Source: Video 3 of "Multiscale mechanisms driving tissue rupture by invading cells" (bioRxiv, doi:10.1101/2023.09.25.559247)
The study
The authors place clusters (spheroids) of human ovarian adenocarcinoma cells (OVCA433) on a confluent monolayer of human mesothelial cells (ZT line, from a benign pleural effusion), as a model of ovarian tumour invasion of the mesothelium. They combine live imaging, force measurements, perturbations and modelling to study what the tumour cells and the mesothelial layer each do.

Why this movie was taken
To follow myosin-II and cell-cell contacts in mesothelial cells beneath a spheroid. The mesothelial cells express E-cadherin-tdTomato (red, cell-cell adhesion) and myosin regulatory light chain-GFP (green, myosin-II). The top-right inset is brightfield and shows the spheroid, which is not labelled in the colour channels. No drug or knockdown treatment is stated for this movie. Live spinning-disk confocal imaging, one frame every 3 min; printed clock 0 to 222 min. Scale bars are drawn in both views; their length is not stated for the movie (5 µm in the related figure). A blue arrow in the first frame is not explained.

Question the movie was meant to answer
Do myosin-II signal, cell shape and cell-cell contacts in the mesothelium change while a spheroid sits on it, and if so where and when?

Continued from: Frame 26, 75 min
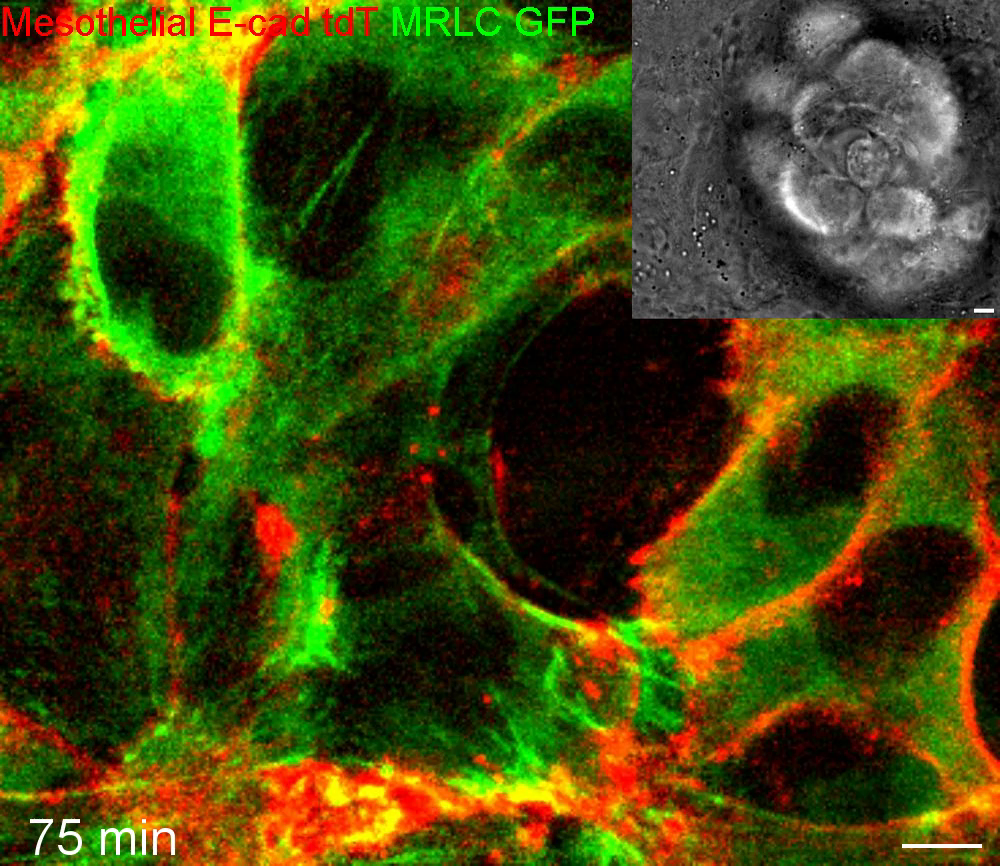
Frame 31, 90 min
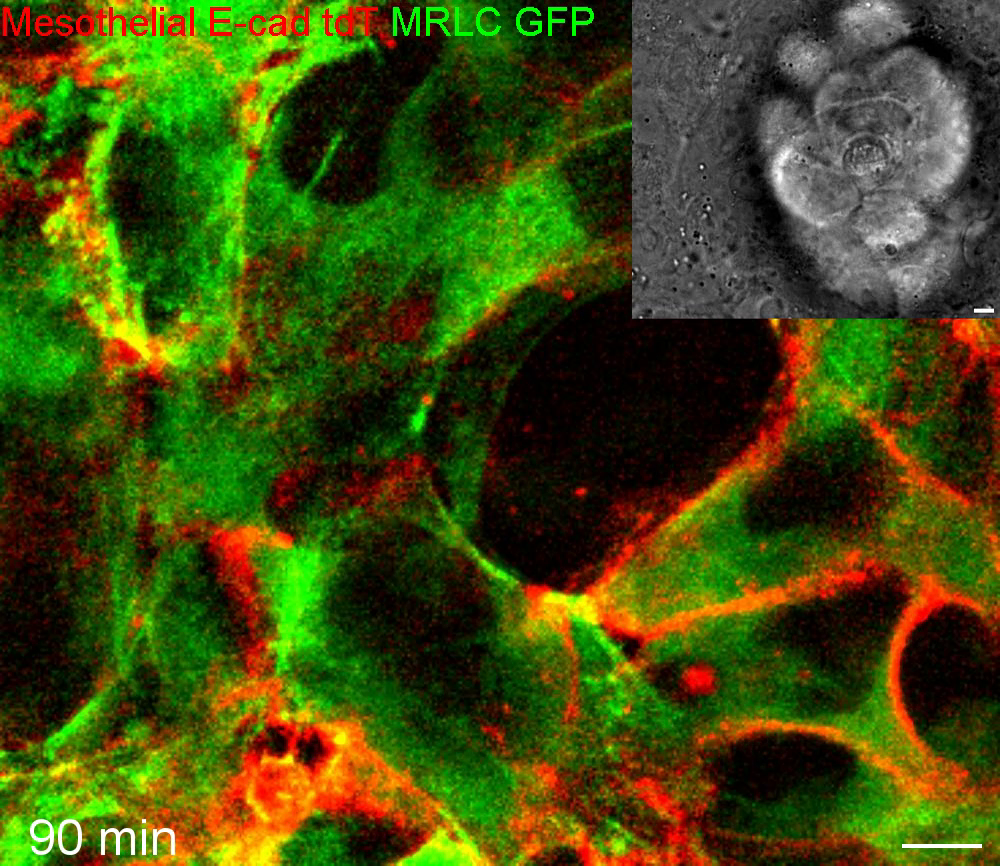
The mesothelium partly repairs the junction that gave way at 69 minutes, while the main opening stays. The nearer elongated cell starts with a blunt end bearing E-cadherin spikes. By 81 minutes its edge facing the opening has straightened and gained some myosin-II, and between 84 and 87 its tip tapers back to the hub. By 90 myosin and E-cadherin meet there again, probably a re-formed contact, drawn together by edge tension and hub contraction or by active extension. The repair is local: a small dark pocket, perhaps a residual gap, lasts beside the hub from 81 minutes, and the opening's upper right edge recedes against the layer's drift. The smooth, oval outline still fits an unlabelled tumour cell holding it open.

The upper-left contracting cell keeps a thick myosin cortex until 84 minutes, then it thins as the cell's lower end narrows, suggesting a transient pulse or a focal shift. Two small dark pockets appear in the E-cadherin-rich patch at the lower left by 87 minutes, possible new separations. The spheroid's lobes rearrange without obvious spreading.

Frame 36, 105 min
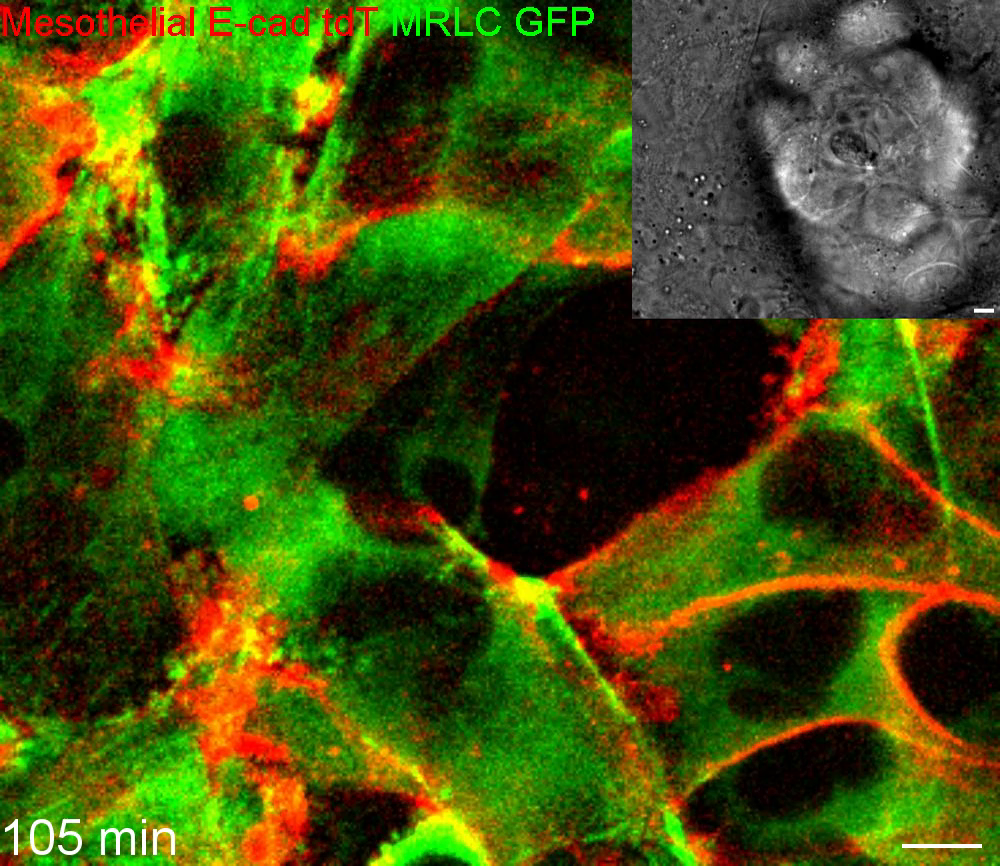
The upper-left cell's thick myosin-II cortex reorganises as contacts around it strain again, so the thinning noted earlier did not mark lasting relaxation. Myosin lines its rounded lower end at 96 minutes, then breaks into short fibres and patches from 99. Its right border separates into two myosin-rich bands with a dark gap between them, clearest at 102. A small pocket opens at the E-cadherin-rich lower tip at 102 and is gone by 105, when the tip is narrow again. Contractile strain could part these contacts briefly, although overlap or a focal change could imitate it.

Elsewhere repair advances: the pocket beside the hub closes by about 99 minutes, and a long, straight myosin cable extends along an E-cadherin-lined border below the hub by 105, probably a re-formed contact under tension. Both lower-left pockets also disappear.

The main opening neither closes nor clearly grows. To its left, a faintly labelled zone widens beneath a straightened E-cadherin border, possibly a thinned cell margin. The spheroid rearranges without obvious spreading.

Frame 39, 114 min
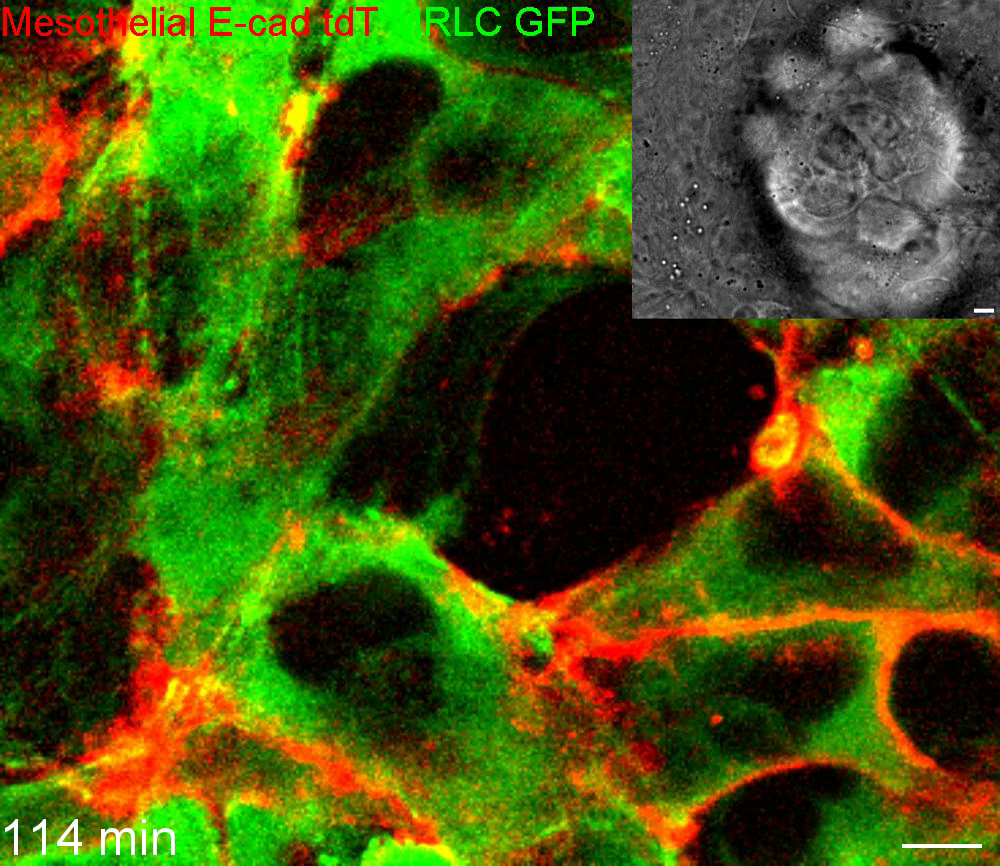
The cell just below the opening rebuilds its upper cortex and contacts. By 108 minutes, E-cadherin and myosin-II form a band along its left flank, and by 111 this sharpens into an angular border joining the lower-left patch to the opening's rim. By 114 myosin thickens along the upper cortex, with a small myosin-bearing protrusion at the opening's edge. This probably strengthens a loaded junction, but several nuclei sharpen as stress fibres fade, so some of the change could be a focal shift upward.

The hub does not stay intact. Its dense myosin focus splits around a small dark pocket by 108 minutes, and the straight cable below it is lost by 114 while the pocket remains. The repair there was therefore less stable than the 105-minute note suggested.

On the opening's right edge, ragged E-cadherin condenses into a ring-like knot by 111 minutes, probably folded or internalising membrane. The opening begins to widen again, by roughly a tenth to a fifth, and still no complete myosin ring surrounds it.

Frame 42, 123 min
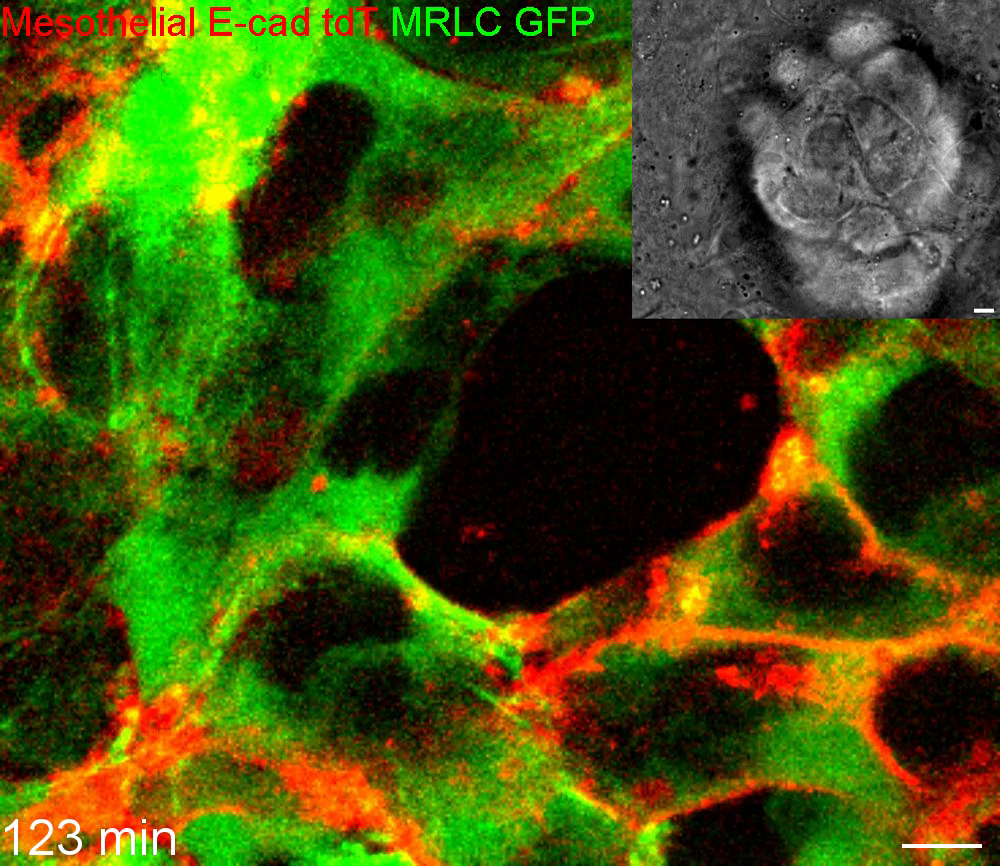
The opening beneath the spheroid widens fast, gaining about 30% in visible area in 9 minutes, while the mesothelial cell at the upper left remodels its cortex. The left rim moves outward farther than the hub and nearby nuclei drift, while the knot on the right edge moves the opposite way, so drift alone cannot explain the change. Part of the faintly labelled margin on the left is lost into the dark area, probably thinned mesothelium giving way or drawn back. The small protrusion at the lower-left rim merges by 120 minutes into a myosin-rich margin, leaving that side smooth and bowed. Over the same minutes several spheroid cells come into sharp focus within the opening's outline, with distinct borders between them. Tumour cells are therefore probably entering and filling the gap, though a focal shift could sharpen them and rim tension could also widen it.

In the upper-left cell, a curved border of myosin-II and E-cadherin emerges from 117 minutes and sharpens by 123, as myosin gathers densely above it. The neighbouring nucleus narrows and shifts toward this cell, suggesting contraction passed through a contact, though cell overlap or a focal shift could contribute.

The knot collapses into a compact streak, probably folded membrane compacting. Below it, E-cadherin and a myosin focus appear in the elongated cell by 120 minutes, possibly new local contraction. The hub's small pocket persists.

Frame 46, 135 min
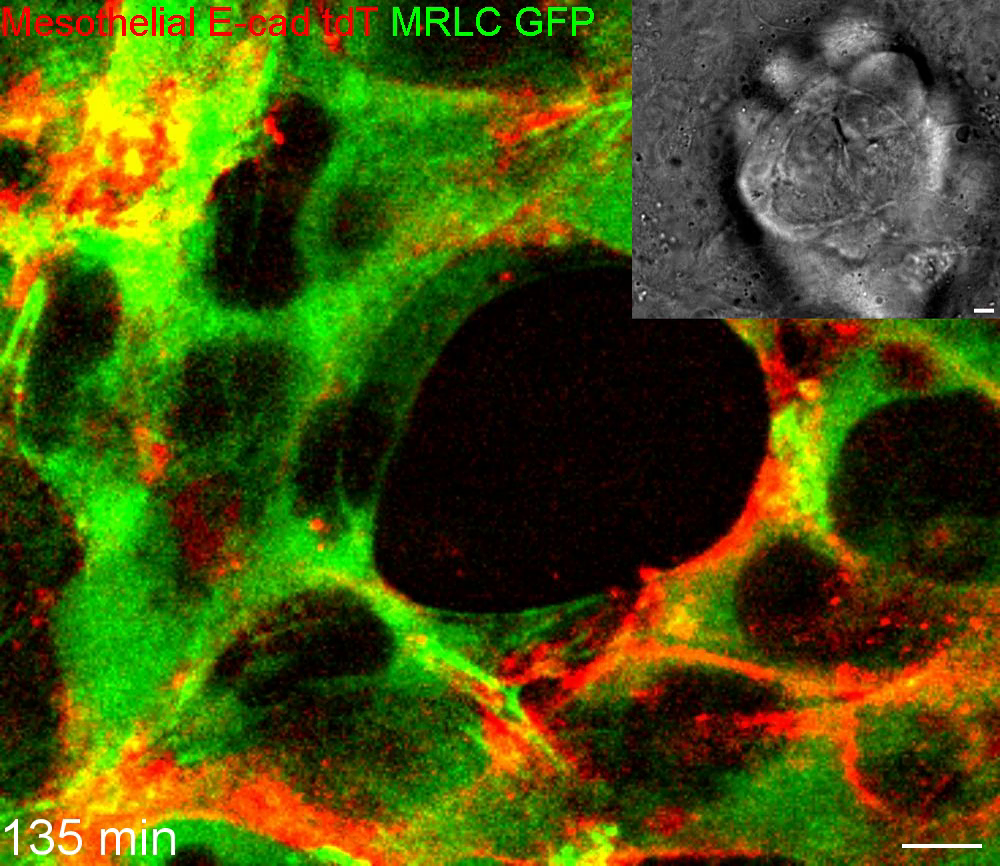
The upper-left cell makes another fast contraction, and its cortex gives way at the top as the first triangular cell's corner did. Myosin-II is dense there from the start. E-cadherin-edged dark pockets appear beside it at 126 minutes, and by 129 its upper end is a sharp myosin-rich peak. Between 129 and 132 the peak collapses into a low arc, and ragged E-cadherin spreads outside it, probably folded or overlapping membrane. The pocket is covered again, so any separation was brief.

The opening gains about another sixth in visible area and bows farther left, but its lower margin does not follow the layer's downward drift. A thin strip with fine myosin fibres now lies between it and the hub, suggesting local margin spreading rather than closure. In brightfield, a rosette of sharply focused spheroid cells fills the opening's outline closely, as expected if tumour cells occupy and spread within the gap, with the rest of the cluster still above or beside them.

A straight myosin cable re-forms from the lower-left rim through the hub by 129, while myosin also gathers on the right rim. Fibres now crossing several nuclei suggest some shift toward the base.

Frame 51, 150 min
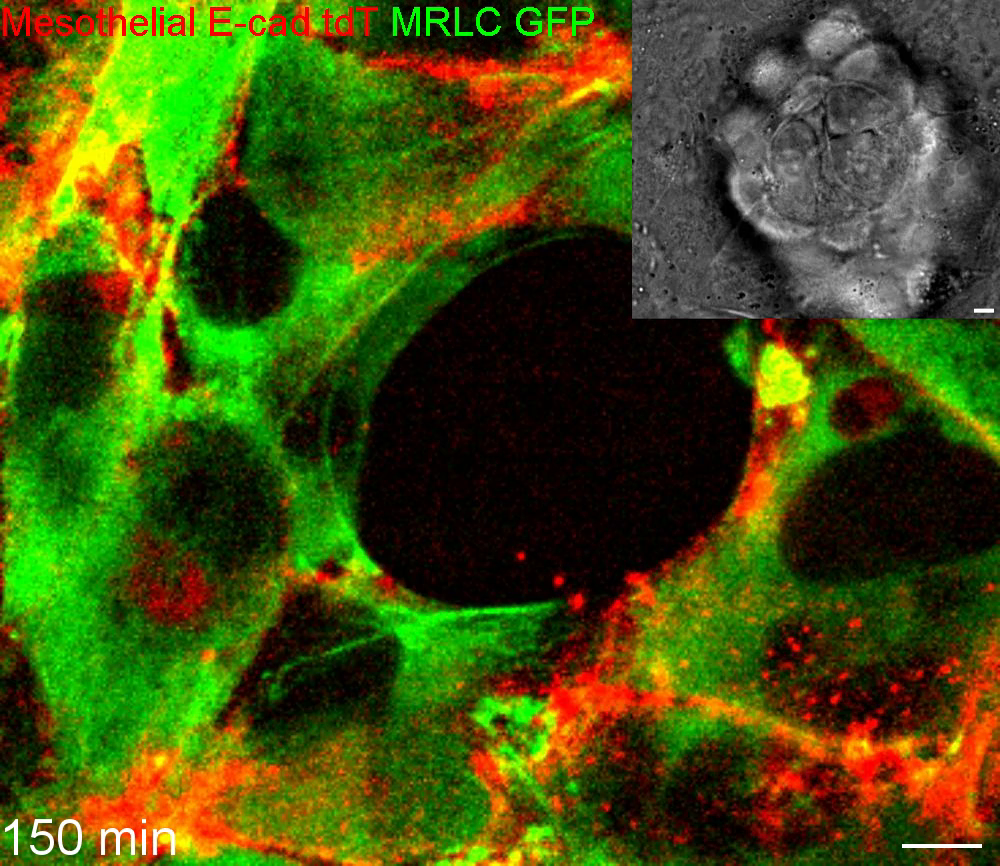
The mesothelium reroutes its contractile load around the opening, which barely changes size. The straight myosin-II cable through the hub, still intact at 138 minutes, breaks up by 144, and its remnants curl into a patchy myosin clump. Over the same minutes, myosin sharpens along the opening's lower rim. Release of tension could make a snapped cable recoil this way, though disassembly or rotation out of focus is possible. The rim myosin is still only partial, so closure is not under way.

On the right rim, the elongated myosin band compacts into a round knot rich in both labels, probably collapsed cortex and membrane.

The upper-left cell's myosin-dense body narrows to a point, and from 144 minutes an E-cadherin-edged slit opens below it, still present at 150: probably another strained contact.

In the lower-right cell, E-cadherin spots multiply as the nucleus is obscured, suggesting internalised cadherin or a focal shift. Within the opening, the sharply focused spheroid cells keep filling the outline and pause with it rather than spreading farther.

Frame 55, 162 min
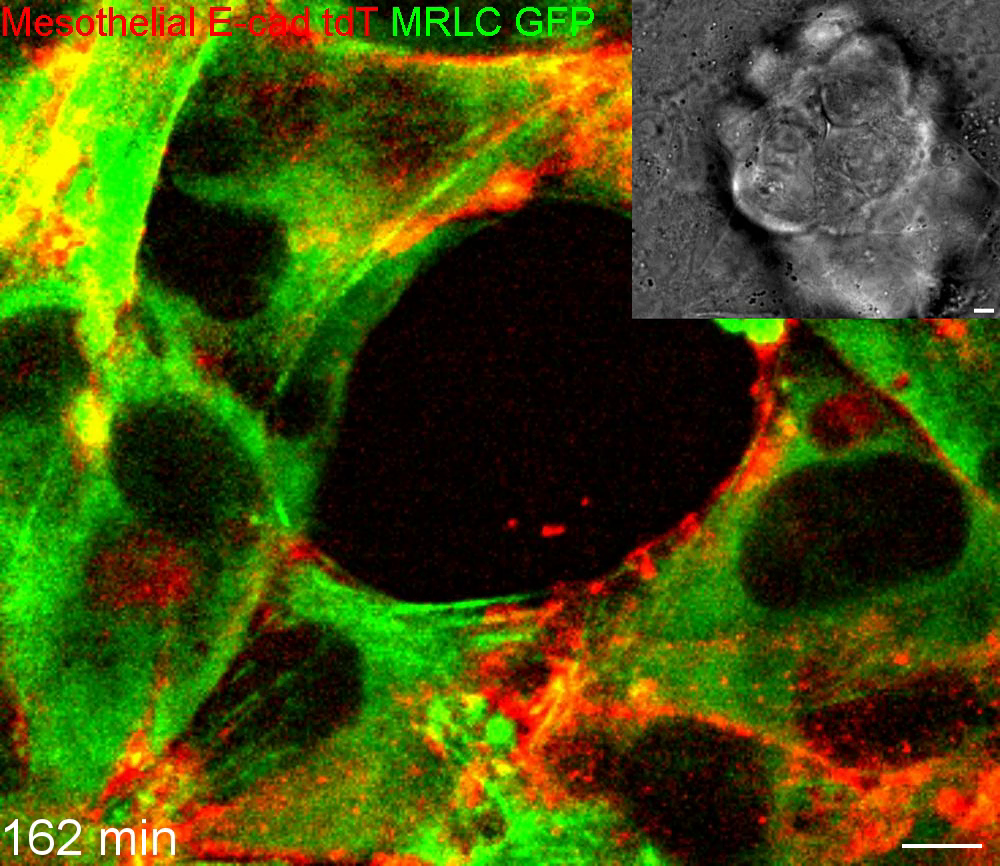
The mesothelium re-covers one strained contact while the main opening widens again, by about 15% in visible area. In the upper-left cell, the pointed myosin-II-dense body extends past the neighbouring nucleus into a long strap, and the slit below it, still open at 153 minutes, narrows until little remains at 162. E-cadherin gathers beside the strap, forms a ring around a myosin-rich spot by 156, then fades, probably membrane folded and perhaps internalised after contraction.

The opening's right rim moves outward against the layer's leftward drift, and its left rim moves slightly farther than that drift, consistent with tumour cells pressing or the rim being pulled apart. Myosin bundles thicken along the lower rim, and E-cadherin becomes a thinner line on the right. The load-bearing rim is still only partly myosin-lined, so it braces the gap rather than closing it.

The hub's myosin clump breaks into scattered spots, supporting loss of the cable. Lower-right E-cadherin spots thin out as that nucleus clears, so their earlier increase was brief or focal. In brightfield, the focused spheroid cells still occupy the opening and the cluster's lower-left margin smooths around it.

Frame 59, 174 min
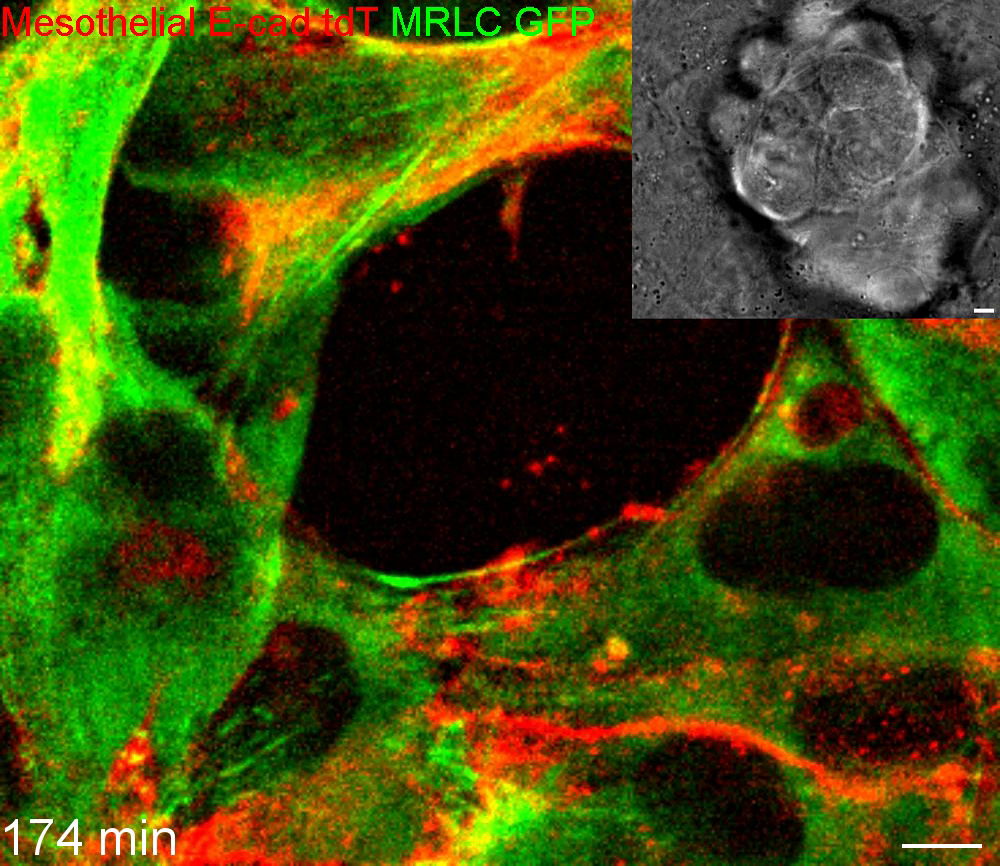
The opening beneath the spheroid keeps enlarging, and its margins become smooth and taut. Its upper edge retreats most, the right edge still moves against the layer's leftward drift, and the lower edge rises only a little. A strand carrying E-cadherin hangs from the upper rim from 171 minutes, probably membrane left behind as that edge withdrew.

Along the lower rim, separate myosin-II bundles give way to one thin cable that continues into an E-cadherin line on the right, replacing much of the ragged edge. A stretched or contractile rim could look like this, but with the opening growing, myosin is not closing it. A tumour cell pressing from inside remains plausible.

Upper-left myosin fibres run along the rim while E-cadherin gathers in a wedge beside the nearby nucleus, possibly a junction or overlapping membrane under load. A pocket in the left rim fills in, but a small E-cadherin-edged gap opens beyond the myosin-rich strap by 171 minutes. Below the opening, patchy E-cadherin joins into a continuous border, so adhesion there appears maintained.

